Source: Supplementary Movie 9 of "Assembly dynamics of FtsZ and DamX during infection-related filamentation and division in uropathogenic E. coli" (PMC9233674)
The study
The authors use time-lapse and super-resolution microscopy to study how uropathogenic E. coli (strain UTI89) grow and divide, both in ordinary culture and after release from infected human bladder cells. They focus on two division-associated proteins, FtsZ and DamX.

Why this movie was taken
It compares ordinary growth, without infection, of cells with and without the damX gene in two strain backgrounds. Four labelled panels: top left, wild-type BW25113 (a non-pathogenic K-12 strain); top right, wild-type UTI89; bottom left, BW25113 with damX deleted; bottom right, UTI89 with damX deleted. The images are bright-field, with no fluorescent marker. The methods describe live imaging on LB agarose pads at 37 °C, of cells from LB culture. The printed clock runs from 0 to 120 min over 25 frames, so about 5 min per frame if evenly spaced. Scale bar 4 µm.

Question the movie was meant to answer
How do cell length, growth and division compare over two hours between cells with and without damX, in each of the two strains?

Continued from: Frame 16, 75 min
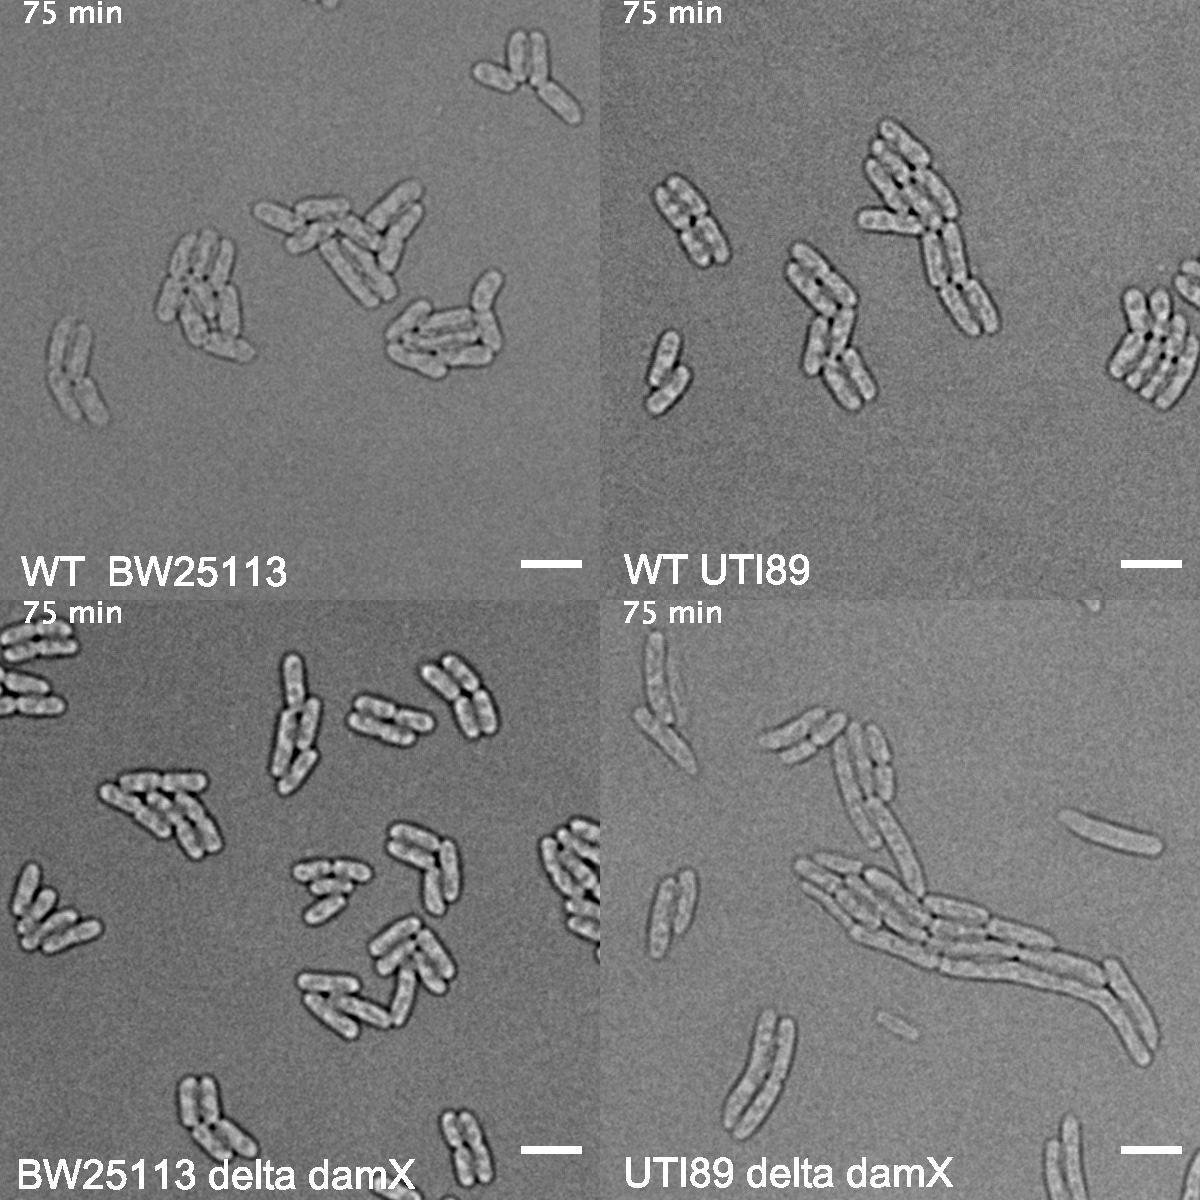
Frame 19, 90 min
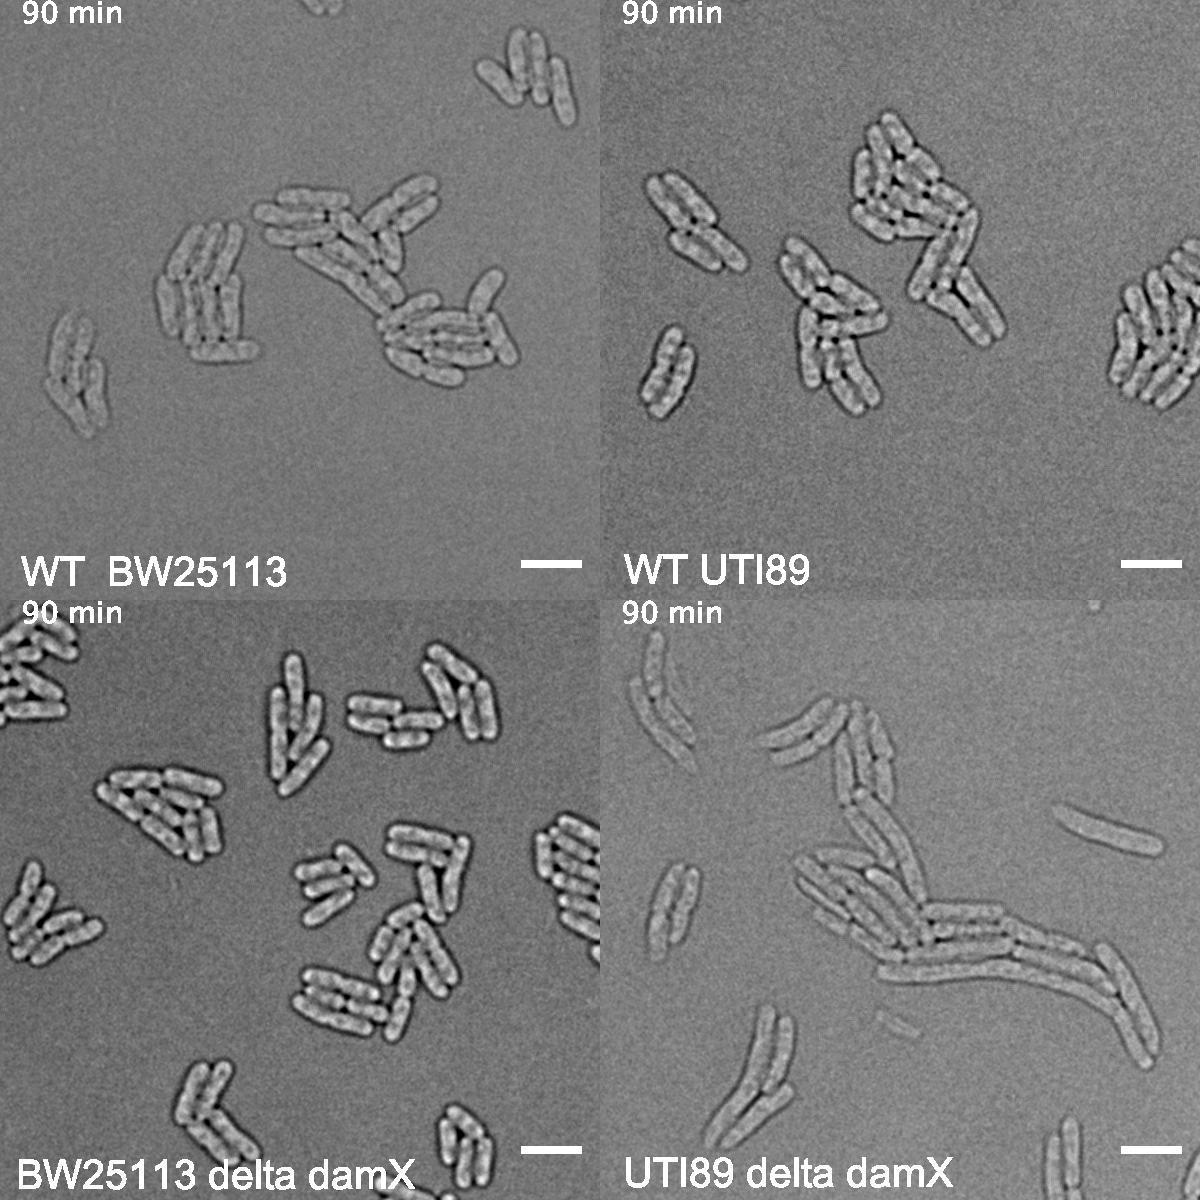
The UTI89 ΔdamX filament keeps growing, from about 16 to 20 µm end to end in 15 min, and its newest pole slides free past the piece it has just released. At its opposite end, the bend seen at 75 min sharpens into a notch that sets off a roughly 4 µm end piece, so a septum is likelier than mere buckling, leaving about 16 µm undivided. Other mutant septa also close: of the two 8.5 µm cells, one splits near midcell from about 80 min and its daughter swings outward, while its partner reaches about 10 µm, bent but not clearly pinched. A daughter of the 11 µm cell that divided late also splits, by about 80–85 min. Late division therefore still yields cells that can divide again. The once-plasmolysed rod lengthens slowly, to about 7.5 µm. The arrested small cell and the faded daughter are now barely visible outlines, as expected if they have lost their contents.

Both wild types and BW25113 ΔdamX keep coupling elongation to septation. Their sisters fold into tighter rows, including a UTI89 pair that swings from staggered to parallel, and most cells remain short.

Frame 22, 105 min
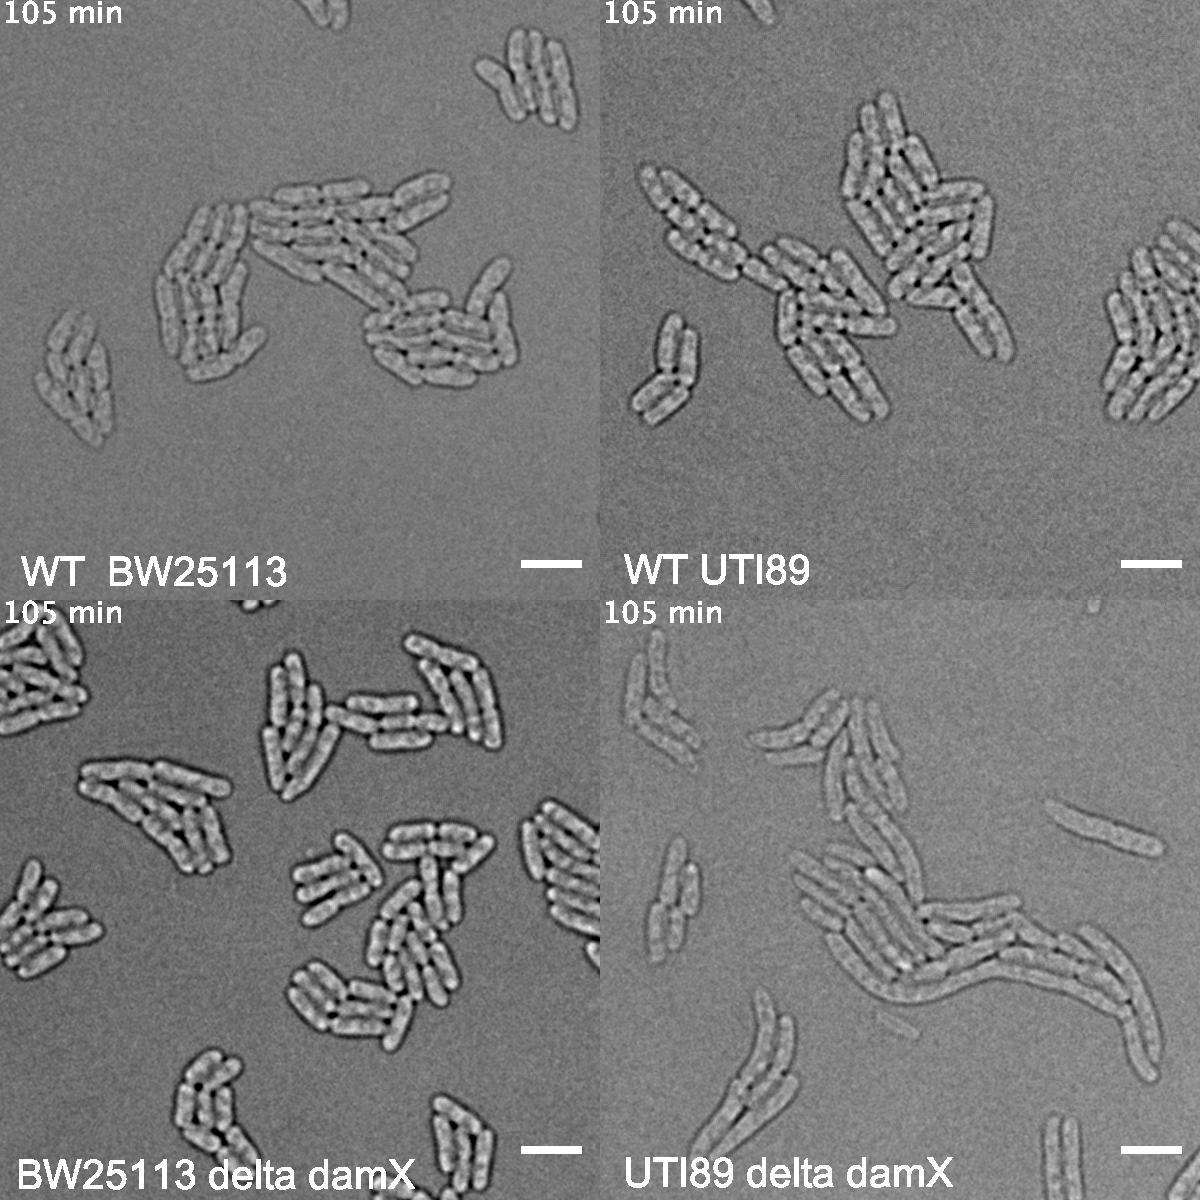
Late septation now reaches two more UTI89 ΔdamX cells. The once-plasmolysed rod lengthens from about 7.5 to 8.5 µm and pinches near midcell by 105 min; its division was delayed, not lost, although the plasmolysis may have contributed as well as missing DamX. The long partner of the side-by-side pair grows to more than 11 µm by 100 min and then divides near its middle by 105 min. An isolated pair of mutant rods, each about 6 µm, becomes a staggered group of about four, so some cells still divide at an ordinary size.

The filament keeps elongating without an interior septum: apart from its 4–5 µm end piece, which tilts at the notch, it now runs about 22 µm. Its free end pushes around the edge of the colony while neighbours hold its middle, which probably bends it into a wave. The small cell is only a faint outline and has not grown.

The other populations divide on schedule. In BW25113 ΔdamX, stacked rods pinch together and the whole stack hinges within 5–10 min. A UTI89 wild-type pair becomes a two-by-two V the same way. Sisters probably reach division size almost together, so aligned septa give a shared hinge. Elongation also pushes once-separate groups into contact, in both wild types and BW25113 ΔdamX.

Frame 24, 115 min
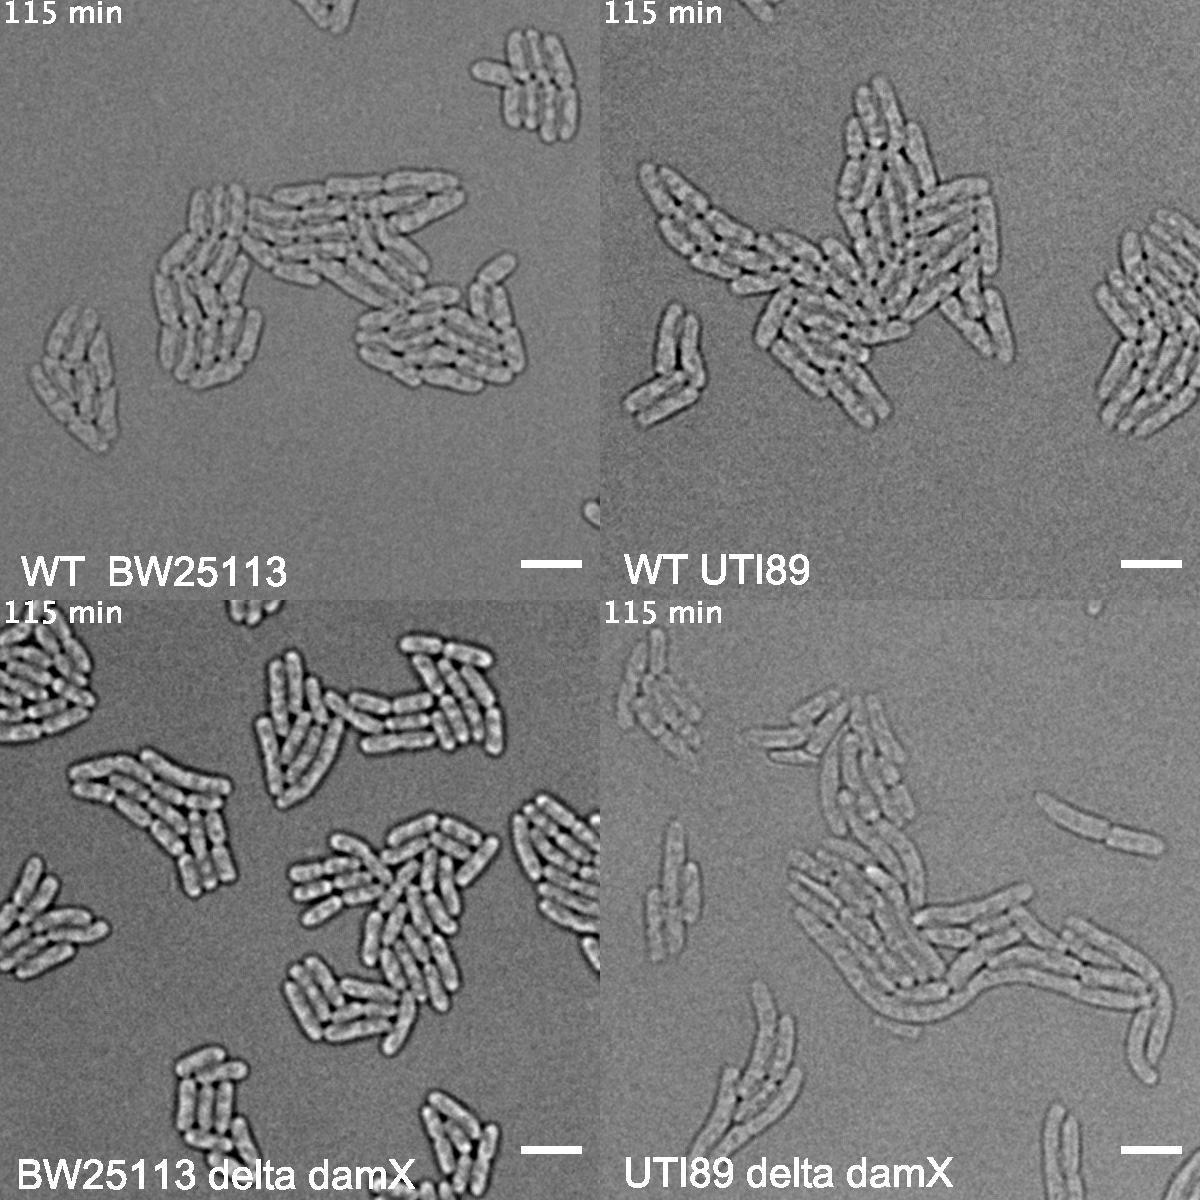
Septation that began late in UTI89 ΔdamX is now finishing: the once-plasmolysed rod pinched at 105 min deepens its waist into a sharp gap by 115, leaving two daughters of about 5 and 4 µm. The daughters of the side-by-side pair's long partner slide past each other, so that late septum has separated as well. The divisome can thus close a delayed septum without DamX.

The filament's short end piece swings to a steep angle against the main body at the notch, which supports a finished septum there. The cell lying along that end, about 11 µm long at 110 min, kinks near its middle by 115, probably as its own septum gives way; it descends from the 4 µm cell set off at the filament's end at the start. The main filament lengthens from about 22 to 26 µm and still forms a wave with no clear interior septum. The faded small cell has still not grown, and the expanding filament now reaches it.

BW25113 ΔdamX again keeps pace with both wild types. Stacked rods show nearly aligned septa and fold there, as does the wild-type BW25113 row of four. Continued elongation merges UTI89 wild-type groups and joins neighbouring BW25113 ΔdamX groups by 110 min, while most of their cells stay short.

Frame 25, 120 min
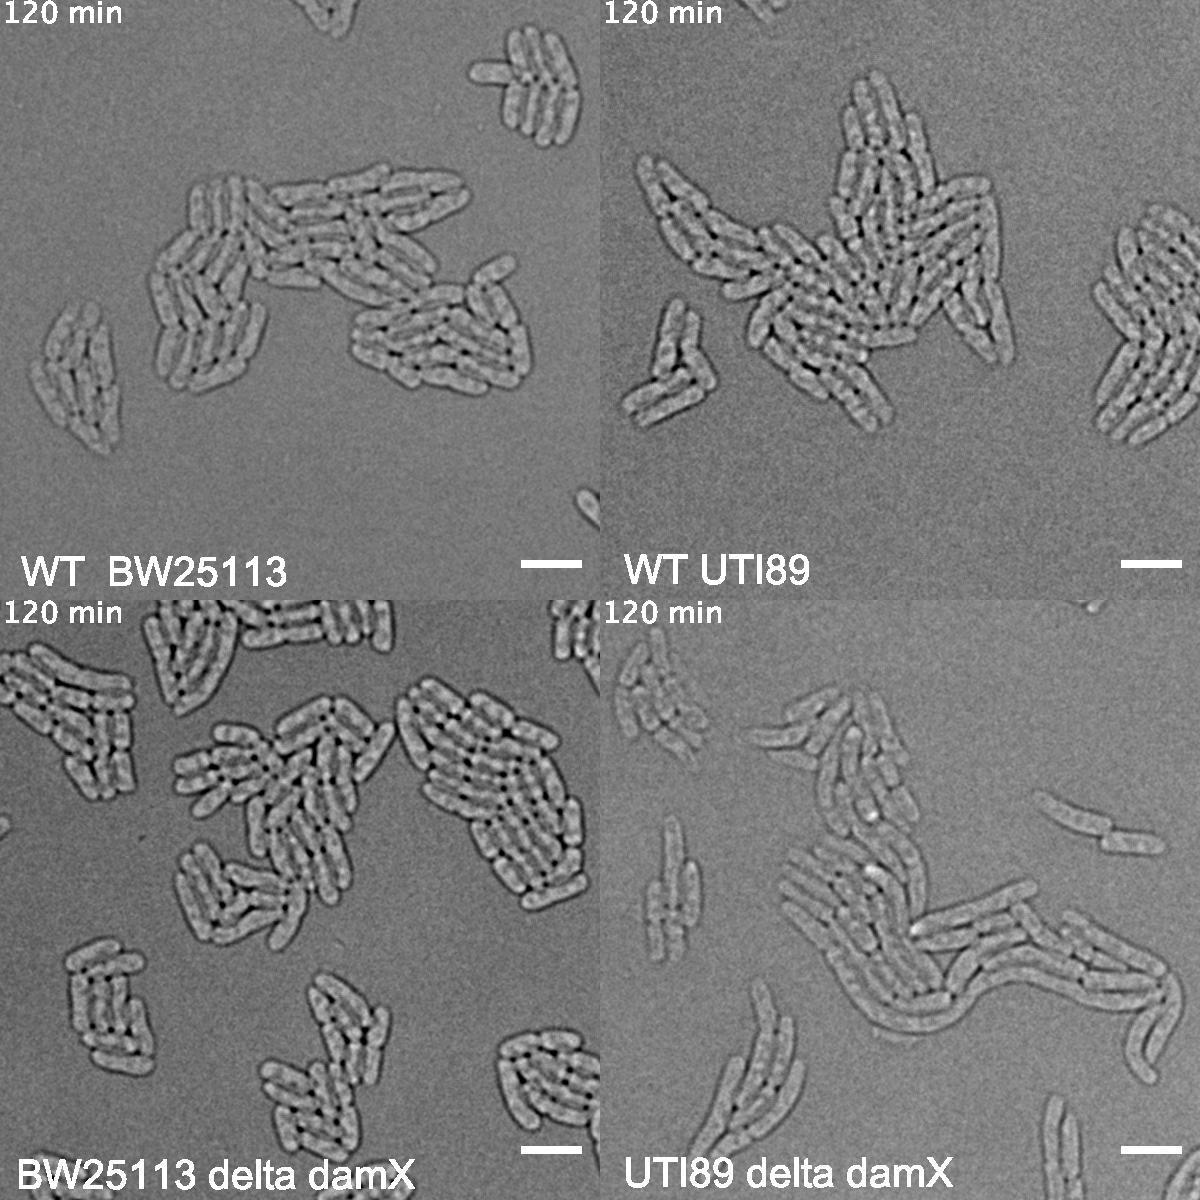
Separation now follows septation in the late-dividing UTI89 ΔdamX rod: its two daughters, end to end at 115 min, slip sideways into a small step, probably as their last envelope links give way while both push outward. The cell beside the filament's end piece parts at its kink into daughters of about 7 and 5.5 µm, again late for its length. The lower daughter and the filament's end piece now lie side by side, bowed apart in the middle. The main filament reaches about 28 µm, and a step in its outline roughly 4–5 µm from its far end may be the next septum, again near an end. Only a faint edge of the small cell remains visible beneath it. The few bright cell ends in the crowd may come from tilting or overlap, or possibly damage.

BW25113 ΔdamX shows only modest further growth, since its large displacement is a field shift. A UTI89 wild-type group sharpens its fold.

Over two hours, K-12 cells stayed mostly short with or without DamX, whereas UTI89 ΔdamX mostly kept growing but divided unevenly, and a few of its cells stopped growing. DamX thus seems to support timely septation in UTI89 without being essential, though few cells were followed and long ones existed from the start.

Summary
*E. coli* rods lengthen by adding wall along their sides, while the divisome builds a septum that splits the cell. In other work, DamX reaches the division site in an FtsZ-dependent way and stimulates a wall synthase there (PMC7642682). All four populations were already growing and constricting at 0 min. By 15–30 min, pinched cells in both wild types and BW25113 ΔdamX had become hinged or sliding pairs. Further rounds of septation gave folded groups by 75 min and packed microcolonies of mostly short cells by 105–120 min.

UTI89 ΔdamX mostly kept growing but divided unevenly. Ordinary rods split, while others lengthened first: three reached about 11 µm before dividing near midcell, at 50–60, 105 and 115–120 min. A filament of about 12 µm at the start released pieces of about 4–6 µm near its ends by 10, 55 and 75 min and probably again from 90 min. Between cuts it lengthened fast enough to double in roughly 40–45 min, and its undivided body reached about 28 µm at 120 min. A rod that plasmolysed by 15 min recovered by 45 and divided at 105–120. One small cell never grew and another daughter stopped growing at about 30 min; both faded to faint outlines.

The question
The movie answers this partly. In BW25113, losing DamX caused no obvious change: cells grew, divided and stayed mostly short in both panels (30, 75 and 120 min). In UTI89, wild-type cells stayed short, whereas ΔdamX cells varied widely in length, with late divisions and a persistent filament (0, 75 and 105 min). Elongation continued in most of these mutants, so septation is probably what lags; DamX seems helpful there but not essential. An earlier study saw no division defect in UTI89 ΔdamX outside infection (PMC4981707), so a minority of long cells may be what differs. The evidence is limited: few cells are shown, the filament predates the movie, crowding hides boundaries, and bright-field cannot show whether FtsZ rings form late or stall. Division rates were not counted.

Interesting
1. The UTI89 ΔdamX filament divides near its ends (10, 55, 75 and 90 min) while its interior stays undivided. In the study's Supplementary Movie 10, an elongated UTI89 ΔdamX cell shows only one or a few FtsZ-mCitrine rings at a time; one forms about 5 µm from an end and precedes division there, while one nearer the middle disappears. Min oscillation or nucleoid spacing may favour end sites, or interior rings may not mature. I am fairly sure of the pattern, less of the cause. FtsZ, MinD and DNA labels in many mutant and wild-type filaments would test it.

2. Growth failed in a few UTI89 ΔdamX cells: one rod lost volume at one end and refilled it (15 and 45 min), and two cells stopped growing and lost contrast much more than neighbours (60, 75 and 90 min). The fading is clear; that it means leakage or death, or depends on DamX, is a guess. Osmotic shocks applied to wild type, mutant and complemented strains, with a cytoplasmic marker and a permeability dye, would show whether the mutant is more fragile.

3. Sisters fold into parallel stacks in both wild types and BW25113 ΔdamX (75 and 105 min), often abruptly. On agar, BW25113 sisters are known to slide side by side, and this depends on the gel and on the outer-membrane lipoprotein Lpp (PMC2818839). Residual pole links plus growth pressure could also contribute. I am confident of the folding, not the mechanism. Amidase and lpp mutants and altered agarose stiffness would test it.

